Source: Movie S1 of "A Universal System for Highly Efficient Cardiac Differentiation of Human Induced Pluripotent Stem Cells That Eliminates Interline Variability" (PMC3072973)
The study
The authors vary the culture conditions used to turn human embryonic and induced pluripotent stem cells towards heart muscle cells, and compare the outcome across cell lines. Cells are aggregated into human embryoid bodies (hEB), about 5,000 cells per well, taken through a sequence of media, and moved on day 4 to adherent 96-well U-bottom plates.

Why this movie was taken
It is an example of a live hEB made from the human embryonic stem cell line H9, on day 9 of differentiation, the day the authors inspect the wells by eye. It is a single transmitted-light view with no fluorescent marker; dark areas are where less light passes through. The paper names no separate structures within this hEB. Images in the study were taken on a Nikon Eclipse Ti microscope. Scale bar 200 µm. No clock is printed, and the frame interval and duration are not stated.

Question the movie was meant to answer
Does the hEB show any movement of its own on day 9, and if so, in which parts and with what pattern over time?

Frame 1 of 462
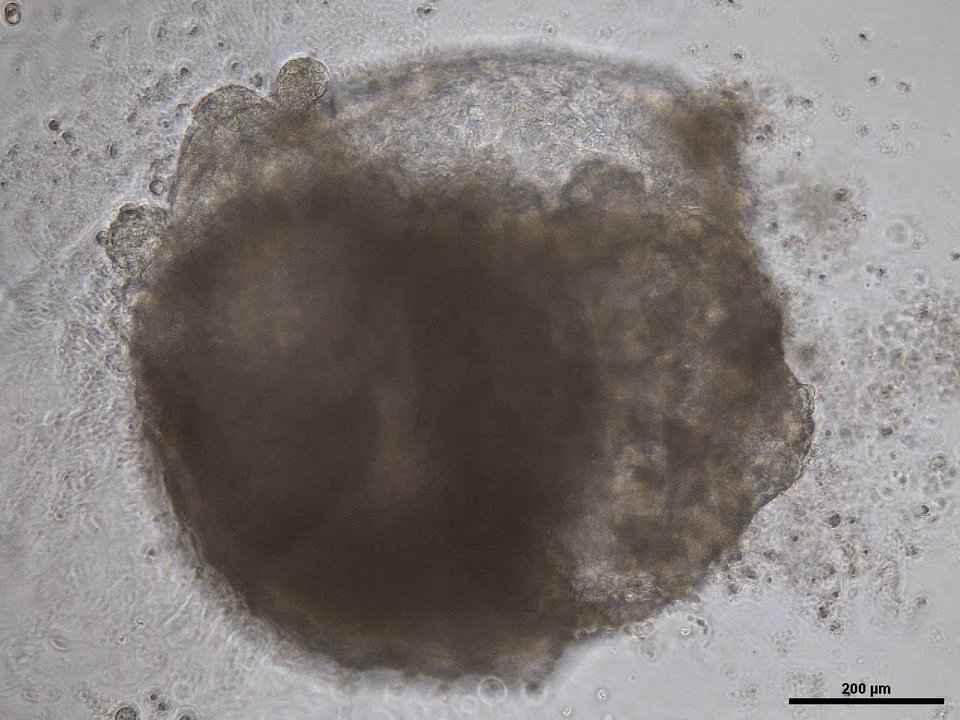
This human embryoid body has grown from an aggregate of about 5,000 H9 stem cells into a mixed tissue nearly 0.9 mm across. In protocols like this, staged signals drive cells through mesoderm to cardiac progenitors, some of which assemble sarcomeres and begin beating at about this age. Such cells can fire without nerves: spontaneous depolarisation lets calcium in, calcium release from internal stores adds to it, and myosin pulls on actin. Gap junctions carry the excitation onward, so a coupled patch should shorten together and tug passive neighbours, whereas drift or remodelling would lack that repeated return. The movie tests whether any such patch exists, where it lies and whether it keeps a rhythm.

The tissue is already uneven. A thick, compact mass blocks most light, with paler zones inside that may be thinner tissue or cavities; a looser, mottled lobe adjoins it, and a translucent dome bulges from one side, probably a thin-walled, fluid-filled cyst. Small rounded buds stud the margin, flattened cells appear to spread over the plastic, and scattered round bodies are probably shed or dying cells. Opacity reports thickness and density, not cardiac identity, and one still frame cannot reveal contraction, so this serves as the reference shape.

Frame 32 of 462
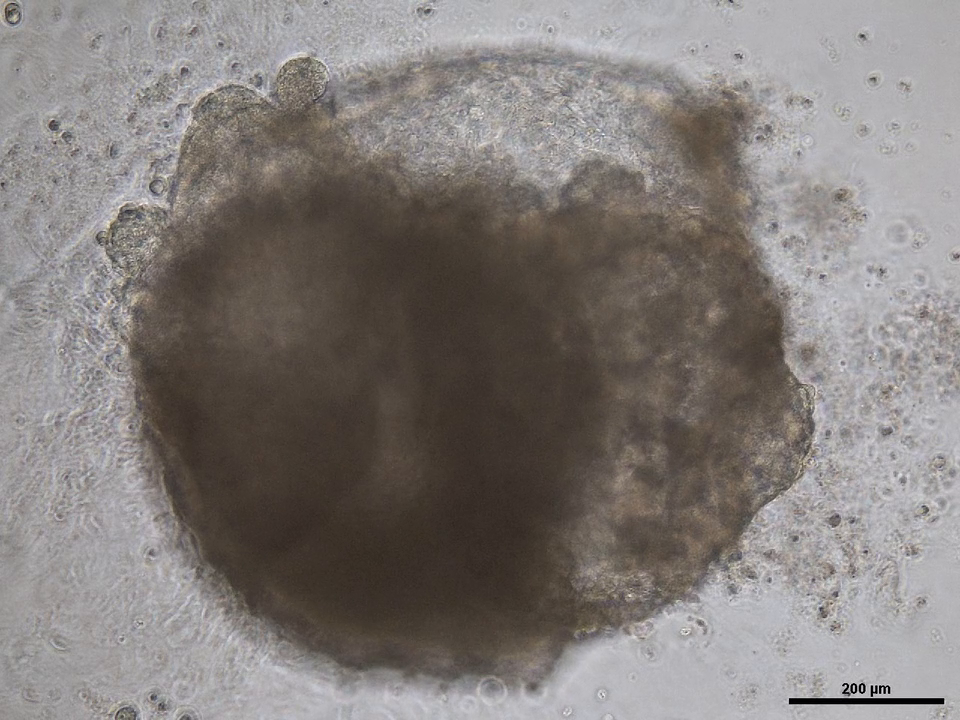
The embryoid body contracts once and relaxes within this interval, so it already holds a working contractile tissue. It lies still until about frame 14. From 15 the lower margin of the compact mass is drawn inward, reaching about 10 µm by 19–22, and most of that has been recovered by 25. The pale streak inside the mass dims and shifts the same way, and the mass rides toward the thin-walled dome, pushing the dome and the nearby buds outward by about 5 µm. The cells spread beside the tissue do not move, so this is the body's own motion.

A pull of this size that returns to the same resting line is what a group of coupled, immature heart muscle cells should produce: excitation lets calcium in, myosin shortens the sarcomeres, and calcium removal plus elastic recoil restores the shape. Slow remodelling or drift would not reverse so quickly. The fine texture of the dome recovers more gradually than its position, probably because compression rebuilds detail late. One contraction says nothing yet about rhythm, and no marker identifies the cells.

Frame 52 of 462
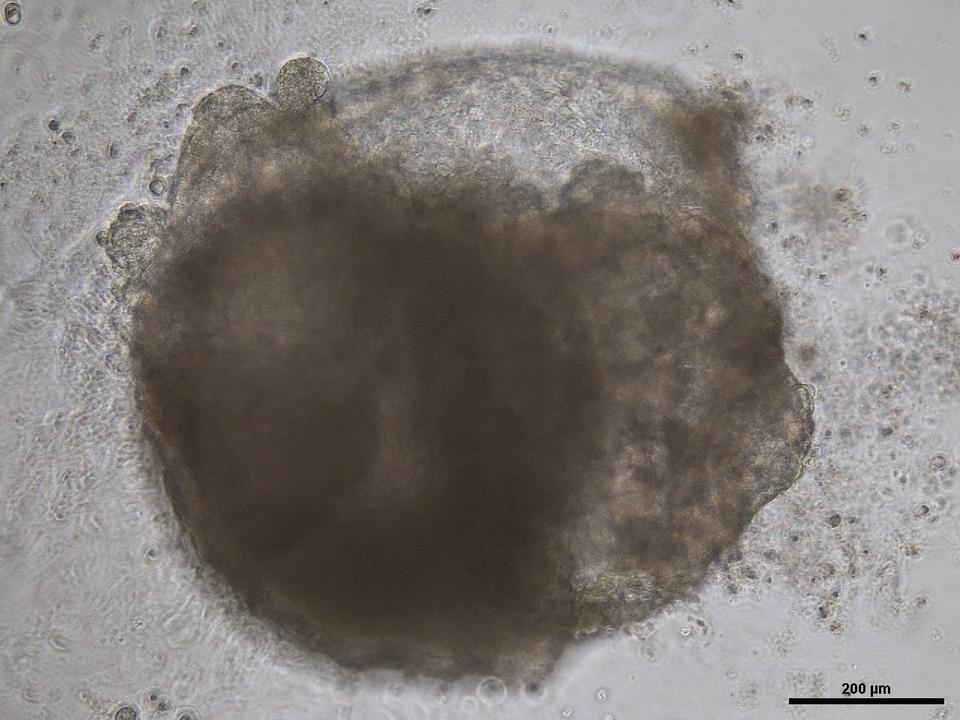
The embryoid body rests throughout this interval after its first contraction. The pale streak in the compact mass keeps its place and length, the lower margin stays on its resting line, and the looser lobe, buds and thin-walled dome hold their positions. The dome's fine texture goes on sharpening slightly without shifting, which is probably compression recovering detail rather than muscle still lengthening.

The contractile cells have therefore let the tissue return fully to its relaxed shape, as expected once calcium has been pumped away and the cross-bridges have let go. No weaker extra twitch interrupts the pause, so no second group of cells is firing strongly enough in this window to move the tissue. In stem-cell-derived heart muscle such a pause is usually the slow depolarisation of pacemaking cells toward threshold, but the movie does not report voltage, and one earlier contraction gives no interval from which to predict the next.

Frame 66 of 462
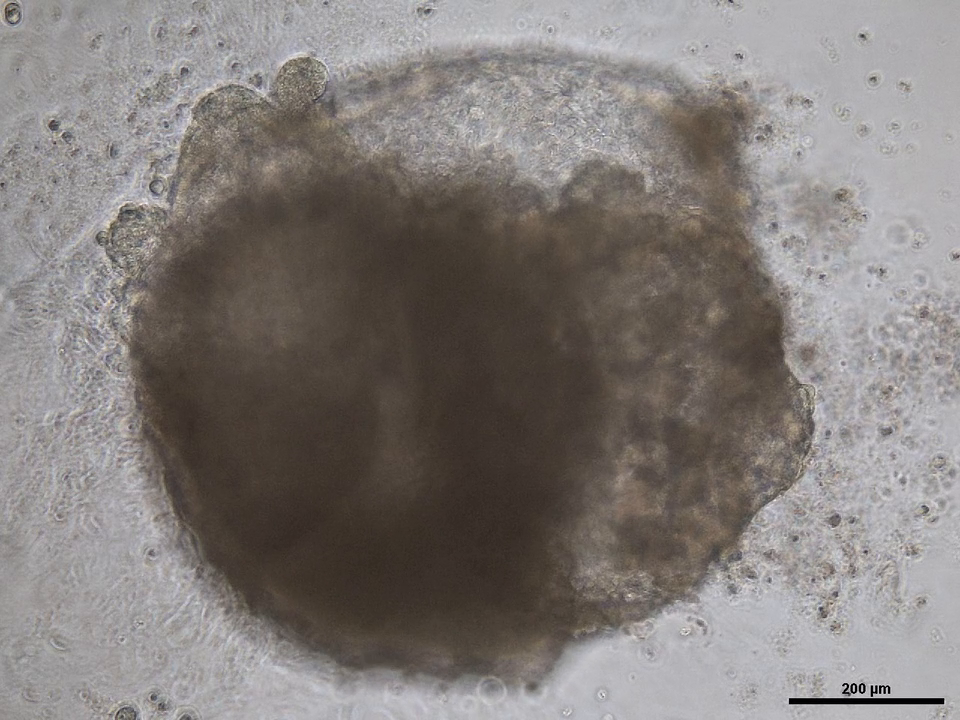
The embryoid body contracts a second time and has nearly relaxed by frame 66. The pull begins at about frame 54, is greatest at 58–61, and has mostly reversed by 64. The lower margin of the compact mass is again drawn inward by about 10 µm, the pale streak dims and shifts with it, and the mass moves toward the dome, which is displaced outward together with the buds and the upper part of the looser lobe. The flank of the mass beside the spread cells hardly moves, and those cells stay put.

The same parts move in the same directions and by the same amount as in the first contraction, about 39 frames earlier. That repetition favours one group of electrically coupled cells firing as a unit, with the translucent dome carried passively. The visible disturbance lasts roughly 10 frames, rising faster than it falls, which suits quick calcium release followed by slower reuptake and elastic recoil. The dome's texture softens more and for longer than its position changes, so compression exaggerates the recovery.

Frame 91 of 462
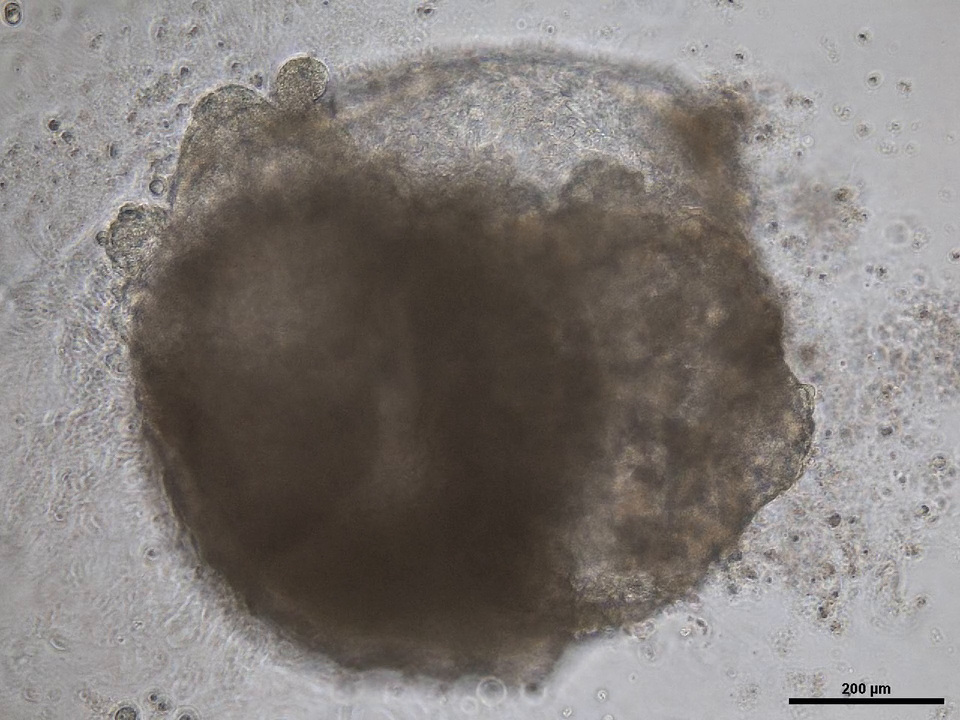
The embryoid body finishes relaxing from its second contraction and then rests to frame 91. The last traces of displacement at 66 fade over a few frames; after that the streak, the lower margin, the lobe, the buds and the dome all hold their positions, and only the dome's fine texture still sharpens a little.

The tissue returns to the same resting shape as before, so the contraction left no lasting deformation: passive tissue stretched or squeezed by the muscle has sprung back. The long quiet stretch again contains no extra beat, as expected if one group of cells sets the pace and needs time to depolarise again. With two contractions starting about 39 frames apart, near 15 and 54, a regular rhythm would put the next near frame 93, so this pause is compatible with regular beating but does not yet test it.

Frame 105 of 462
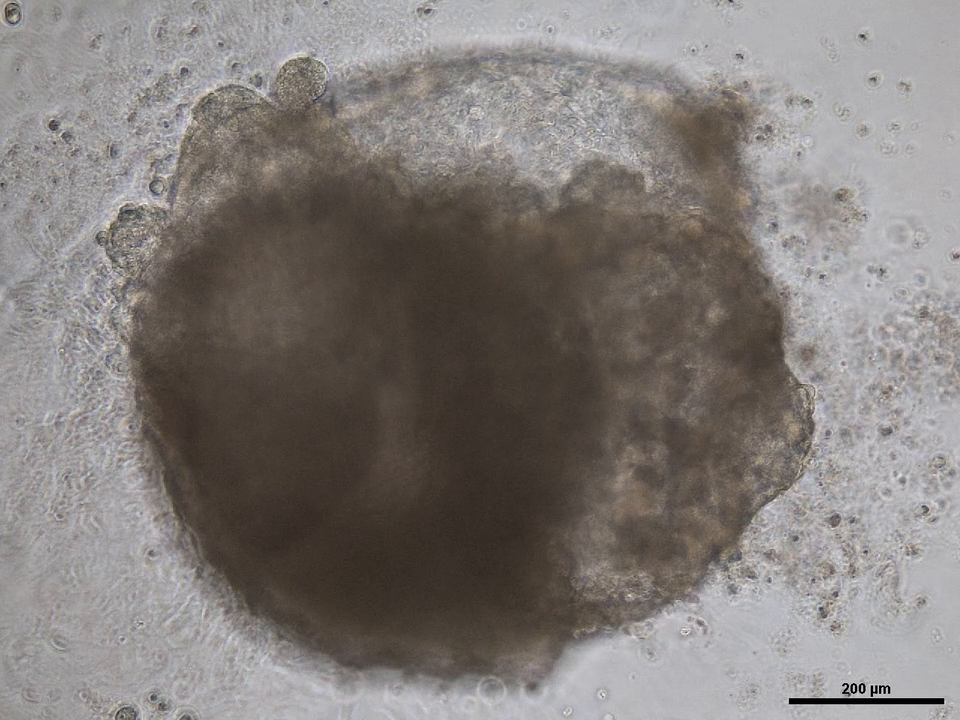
The embryoid body contracts a third time and relaxes, just when a regular rhythm would place it. The pull appears by frame 93, peaks at about 97–98, and is largely reversed by 101. The lower margin of the compact mass is drawn inward by about 10 µm and the pale streak fades and shifts with it. The dome and the upper lobe smear obliquely because they are moving: they are pushed outward, away from the mass, by about 5 µm, while loose cells outside stay sharp and still.

Three contractions have now begun about 39 frames apart, with the same parts moving each time. This suits pacemaking cells that depolarise slowly, fire, and excite coupled muscle cells that shorten as calcium frees actin for myosin and re-extend as calcium is pumped away; in other stem-cell-derived cardiomyocytes both calcium entry and store release are needed (PMC3069979). The movie shows only the movement, so that mechanism is inferred. Compression slows the return of fine texture, so texture alone would overstate the relaxation time.

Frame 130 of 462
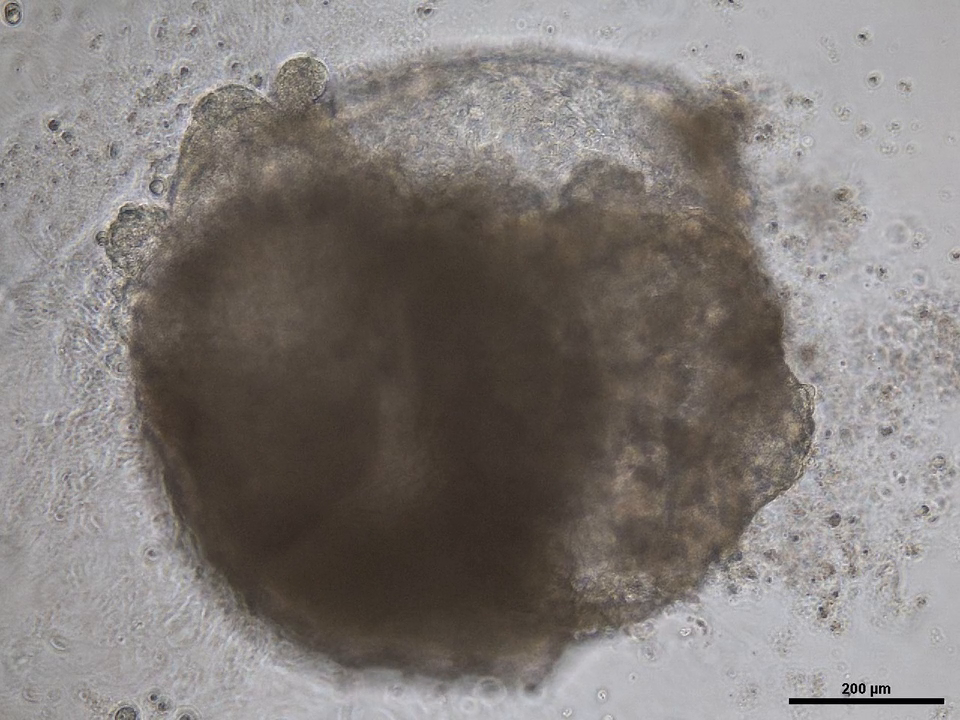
The embryoid body stays at rest through this interval, with no extra contraction. The dome and looser lobe keep their positions and their fine texture, the lower margin stays on its resting line until a barely perceptible outward shift at the end, and the pale streak varies slightly in contrast without moving and returning.

The tissue holds its relaxed shape, as expected when calcium has been cleared, cross-bridges have released and passive tissue has sprung back. The pacemaking cells would probably be drifting back toward threshold. Contractions have so far started near frames 15, 54 and 93, so the next is due at about 132, just after this interval; the stillness is the normal pause between beats. It also shows that no second, independently timed focus is strong enough to move the tissue here.

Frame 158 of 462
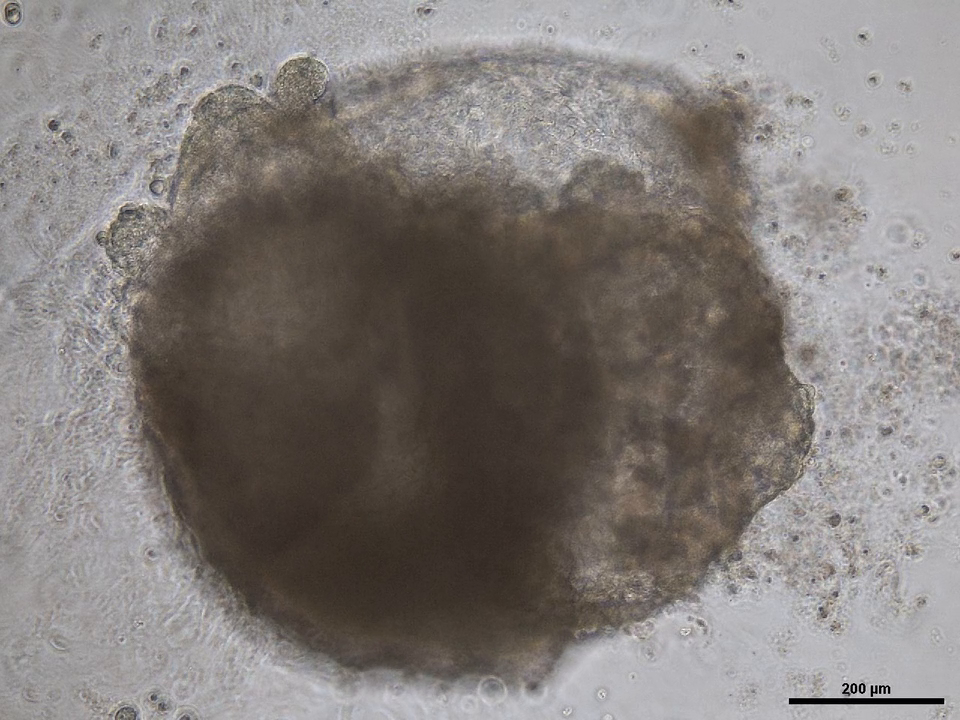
The embryoid body contracts a fourth time, on schedule, and relaxes. It is at rest at 131, strongly deformed by 132, and stays so to about 137; by 140 most of the movement has reversed, and it is quiet from the mid-140s to 158. The lower margin of the compact mass is drawn inward by about 10 µm, exposing more plastic beside it. The pale streak shifts with the mass, dimming and losing its flared lower end, while the dome, nearby buds and upper lobe are pushed outward by about 5 µm.

The start is again about 39 frames after the previous one, and the movement has the same pattern and size. Steady timing favours a slow pacemaking focus over irregular firing. The largest movement is in the compact mass, and the dome and lobe are probably carried, but the pattern of displacement does not reveal which hidden cells shorten and which are dragged. Fine texture returns later than position, probably through compression.

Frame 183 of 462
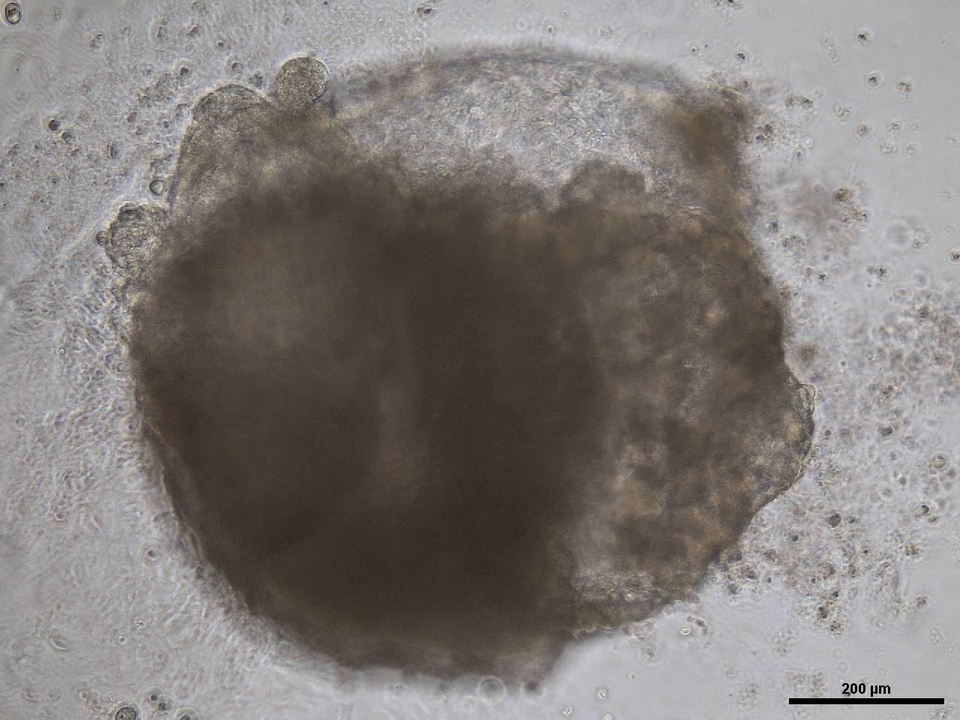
The embryoid body contracts a fifth time and has almost finished relaxing by frame 183. It rests to 171; a slight movement of about 1 µm appears at 173, and by 175–178 the lower margin of the compact mass is pulled inward by about 10 µm. The pale streak shifts with the mass and loses its flared lower end, and the dome, buds and upper lobe are pushed outward. By 181 about nine-tenths of the displacement has gone, so the softness still seen in the streak and dome at 183 is mostly compression.

The start comes about 41 frames after the fourth, close to the earlier gaps of 39. Long rests and single firings suit one pacemaking group driving coupled cells. The pull develops within two to four frames and decays over a few more, in keeping with rapid calcium release, then reuptake and elastic recoil. The repeated pattern makes the contractile tissue probably lie in or against the compact mass, without pinpointing it.

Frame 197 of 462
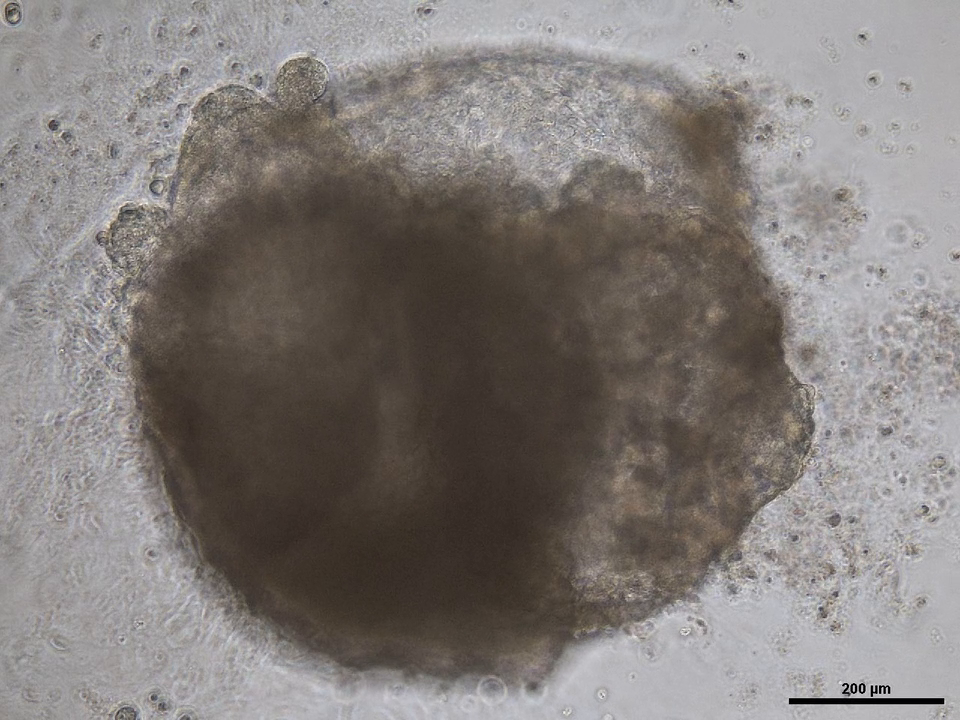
The embryoid body has finished relaxing and rests, with no new contraction by frame 197. The pale streak in the compact mass has its flared lower end back by about 185 and then holds its place. The lower margin is within a micrometre of its resting line, and the buds, looser lobe and dome keep their positions. Fine texture in the dome and streak goes on sharpening, but almost nothing shifts with it, so this late change is mostly video compression catching up.

The return to the same shape means the contraction left no visible lasting deformation, as expected once calcium is cleared, cross-bridges let go and passive tissue recoils. The pacemaking cells would now be drifting back toward threshold. Contractions have started about 39 to 41 frames apart, the last near 173–175, so the next should fall at about 212–215; a quiet stretch here is the ordinary pause.

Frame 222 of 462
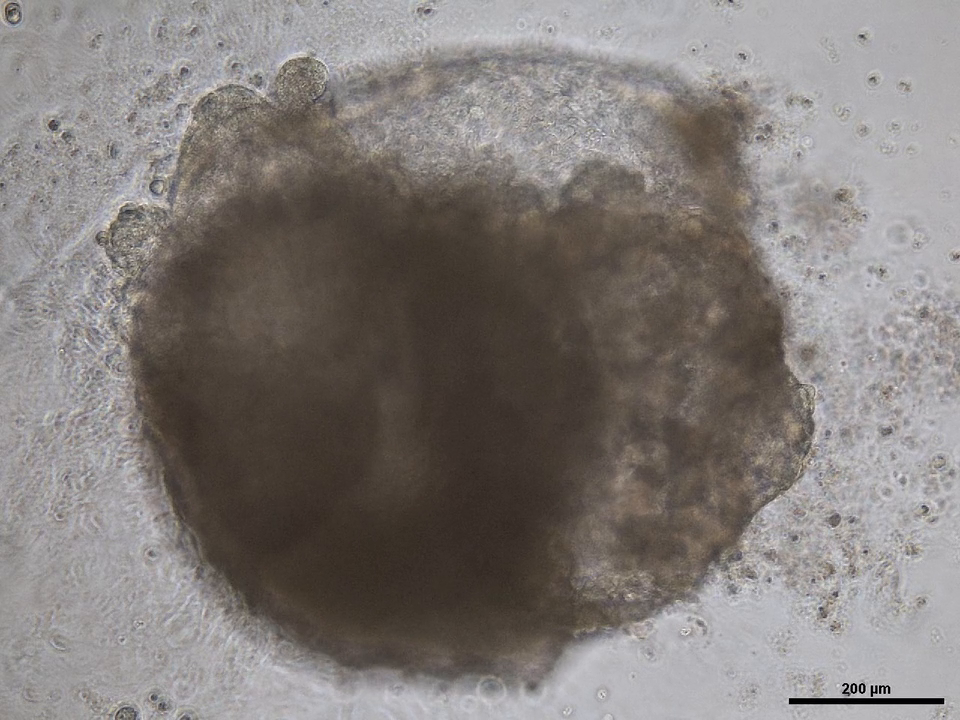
The embryoid body contracts a sixth time, when the rhythm predicted, and is almost relaxed at frame 222. It rests to 211; the pull starts at 212, is greatest at 214–215, eases through 217 and is mostly gone by 220. The lower margin beside the compact mass is drawn inward by about 10 µm and looks smoother, the pale streak dims and shifts with it, and the dome, buds and upper lobe move outward by about 5 µm. The loose cells outside keep their places, so the tissue itself is moving.

The gap from the previous start is about 38 to 39 frames, and the size of the movement matches earlier contractions, so neither the pacing nor the force is visibly changing. A rise within about two to four frames and a fall over the next several fit fast calcium release followed by slower reuptake and elastic recoil. Because border, streak and dome move together and return to the same places, a compression artefact cannot account for the rhythm, although it still delays the return of fine texture.

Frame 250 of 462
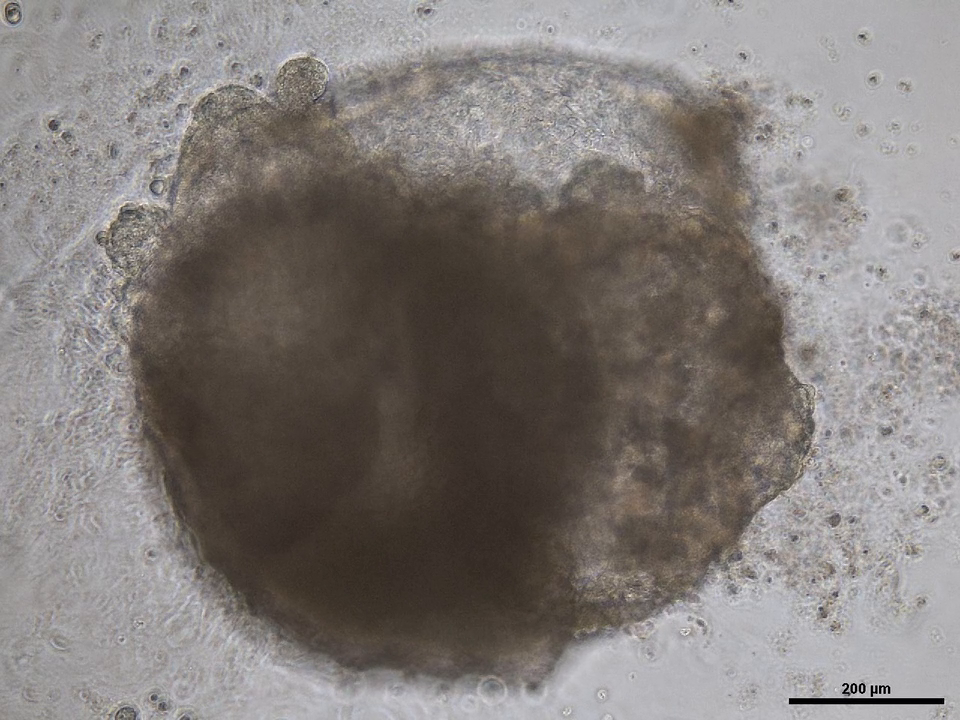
The embryoid body finishes relaxing from its sixth contraction and then rests to frame 250. The pale streak in the compact mass has its flared lower end back by about 227 and keeps its place and length from then on. The lower margin stays on its resting line, and the looser lobe, buds and dome hold their positions. Slight changes in the streak's contrast have no direction and are no larger than flicker between neighbouring frames.

This repeats the sequence of a short contraction, return to the same shape and a long pause. It suits a group of coupled cells whose calcium has been cleared and whose pacemaking membrane is probably drifting back to threshold. No extra beat of any visible size falls in the pause. With the last contraction starting near 212, a rhythm of roughly 40 frames puts the next at about 252, so the quiet stretch is compatible with regular beating without testing it.

